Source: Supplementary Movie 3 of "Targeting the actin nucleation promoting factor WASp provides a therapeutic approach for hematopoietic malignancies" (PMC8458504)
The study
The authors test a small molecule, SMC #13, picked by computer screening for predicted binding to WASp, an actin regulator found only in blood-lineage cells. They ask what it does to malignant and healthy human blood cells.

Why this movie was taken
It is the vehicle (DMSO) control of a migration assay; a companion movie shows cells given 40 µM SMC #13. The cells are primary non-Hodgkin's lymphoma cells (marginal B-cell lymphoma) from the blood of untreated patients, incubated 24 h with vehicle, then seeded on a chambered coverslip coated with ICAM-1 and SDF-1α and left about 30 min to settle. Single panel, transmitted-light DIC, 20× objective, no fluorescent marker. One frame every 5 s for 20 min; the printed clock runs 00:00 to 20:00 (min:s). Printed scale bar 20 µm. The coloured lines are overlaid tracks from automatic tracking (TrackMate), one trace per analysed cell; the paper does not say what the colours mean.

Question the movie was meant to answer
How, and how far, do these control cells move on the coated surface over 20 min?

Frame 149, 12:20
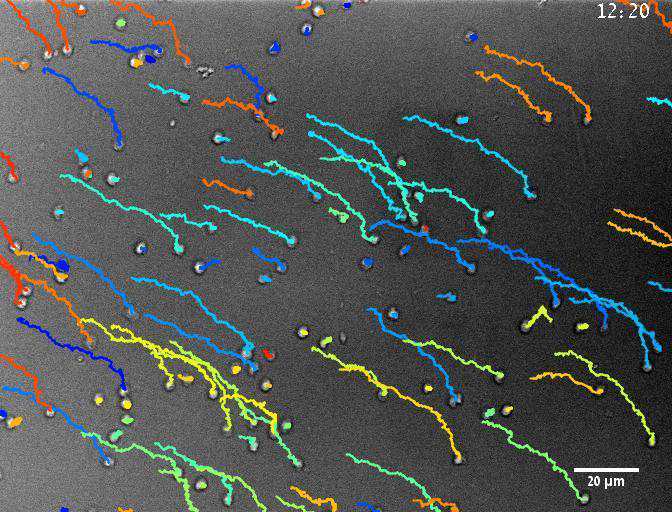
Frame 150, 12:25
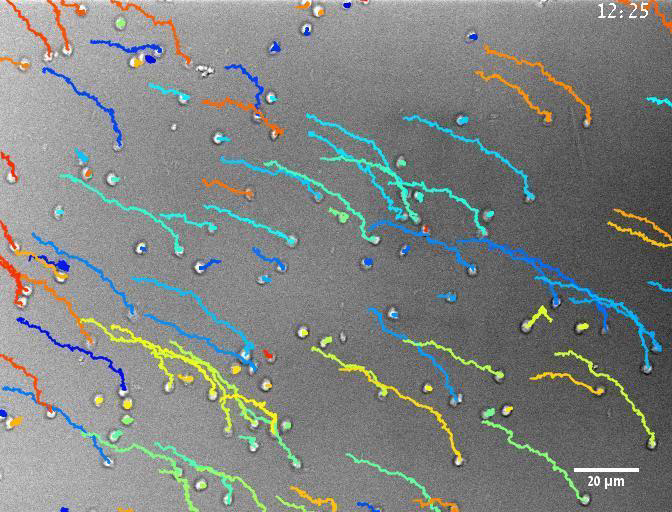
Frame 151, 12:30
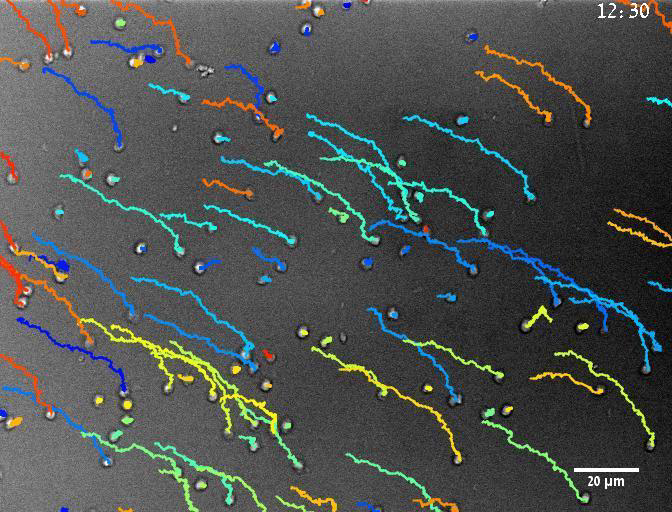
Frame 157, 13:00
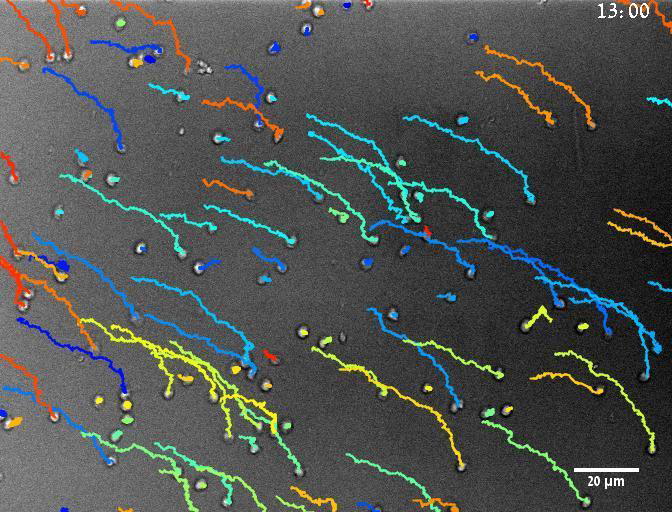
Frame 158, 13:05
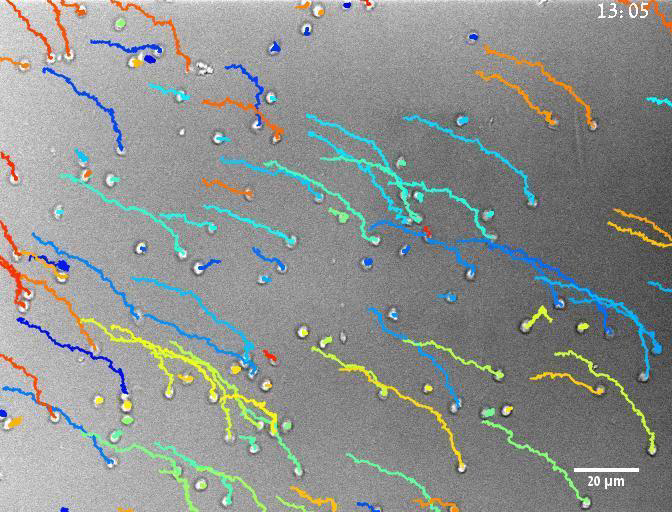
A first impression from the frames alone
A freshly landed cell moves like the established travellers almost at once. Seen: a blurred body sharpens into a round cell, then travels roughly four diameters on the steep heading by 20:00, at a pace and direction close to two established neighbours. Inference: it has had little contact time for integrin activation or polarisation on the coating, so it serves as an internal control for passive drift. It could have been primed by soluble SDF-1α, or have touched the surface earlier.

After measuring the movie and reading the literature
Newly settled lymphoma cell joins shared drift
A lymphoma cell that sinks into view midway through a migration recording moves off at once along roughly the same path as its neighbours, and the few out-of-focus cells seen sweeping past mostly go that way too, so a slow current in the dish may cause part of the recorded "migration".

What could not be tested comes first: the movie has no beads, sealed chamber or contact imaging, so the cause is inferred.

The observation is real for one cell. A blurred body appears near the centre at f137-139, is sharp by about f144 and is tracked from about f147. It travels about 58 px, some four diameters, at 0.60 px/frame and 65°. The 62 mover fragments in that window have a median of 0.52 px/frame and a mean heading of 60°; five nearby fragments run at 0.45-0.74 px/frame and 53-68°. The match is an average only: the cell is faster than nearly all movers at first, then slows to the slowest and ends 45° off their heading.

The reader offered it as an internal control for passive drift. Of four late arrivals, two (B, C) move on without a measured pause, one (D) hardly moves, and one (A) could not be measured well after landing. So newcomers do not all join, and arrival time alone does not decide.

Suspended cells are a better test. All three caught while blurred slow as they sharpen; B drops about tenfold, from 13 px/frame, as expected for a cell sinking through moving fluid towards a wall. B travels at about 8° while attached movers head at 10°; C mostly at 46-76° while they head at 67°. Five of ten detected out-of-focus tracks follow the movers' changing heading. The other five do not; I treat them as noise because shuffled frames give 1-4 tracks, but that choice was made afterwards. A was about 40° off. A tumbling clump takes a similar curved course, and stationary cells argue against stage drift.

A slow, turning current that pushes weakly attached cells is the simplest account, at about 0.7. Firmer gripping would explain C's slowing, but is untested. T cells on ICAM-1 crawl against strong flow (PMC6527389); motion with the apparent flow leans passive, though shear here is unmeasured. Active crawling steered by weak flow remains possible.

Shared headings recur in four of four other movies opened, somewhat looser in CLL (R 0.68-0.80). Flow was not shown in any of them. The paper calls the motion random and plots displacement; its Fig. 3d traces all curve the same way without comment. If current contributes here, displacement in this movie may partly report how firmly cells are held. This does not refute an effect of the drug. Inert beads or a sealed chamber would settle it.

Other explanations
Active crawling, steered or biased by weak flow, after fast priming by SDF-1α: about 0.2. For: resident movers keep about 0.5-1 px/frame for 20 min; few cells move after SMC #13, though that fits stronger attachment too. Against: no start-up pause in B and C; blurred bodies go largely the same way; on ICAM-1, T cells are reported to crawl upstream at 100 s^-1 (PMC6527389), but the shear here is unmeasured.

Soluble chemokine gradient: about 0.04. Against: suspended bodies do not crawl, and the heading turns together in the regions.

Tilted surface (gravity rolling): about 0.04. Against: heading turns with time and blurred bodies are faster.

Stage drift: below 0.02; stationary cells hold position by eye (registration in a check was noisy).

Tracking artefact: below 0.01; C is seen in the grey image before the overlay starts.

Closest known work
PMC6527389 (opened, passages): CD4+ T cells recruited from flow onto ICAM-1 with SDF-1α and P-selectin at 100 s^-1 arrest and mostly crawl upstream, often within 30 s of starting to migrate; it cites marginal zone B cells going upstream on ICAM-1. Same: motion soon after landing, heading set by flow. Different: here flow is inferred, not imposed, motion is with it, and the cells are lymphoma cells. Left as new: only an apparent flow artefact in this movie, not a biological finding.

Abstract only: PMC11271479, αLβ2 activation in T cells within seconds, permits fast priming but not a shared heading; PMC10651737, review of upstream migration; PMC2845813, SDF-1-induced T-cell motility at about 13 µm/min, against 2-4 here on the doubtful bar; PMC7231302, flow-free gradient chambers.

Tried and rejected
Ghost search with window-wide masking found only cell B. The automatic centroid for B locked onto a stationary cell and was discarded, then redone with hand-seeded gates. A full-resolution ghost search gave no output; the half-resolution one ran. Five ghost tracks at 16-21 px/frame were set aside as noise after the fact. Patch registration for drift was noisy. Ghost detection in Movies 1 and 4 found little and had no positive control there, so it does not show still fluid. A search for convection artefacts in such assays found no direct match.

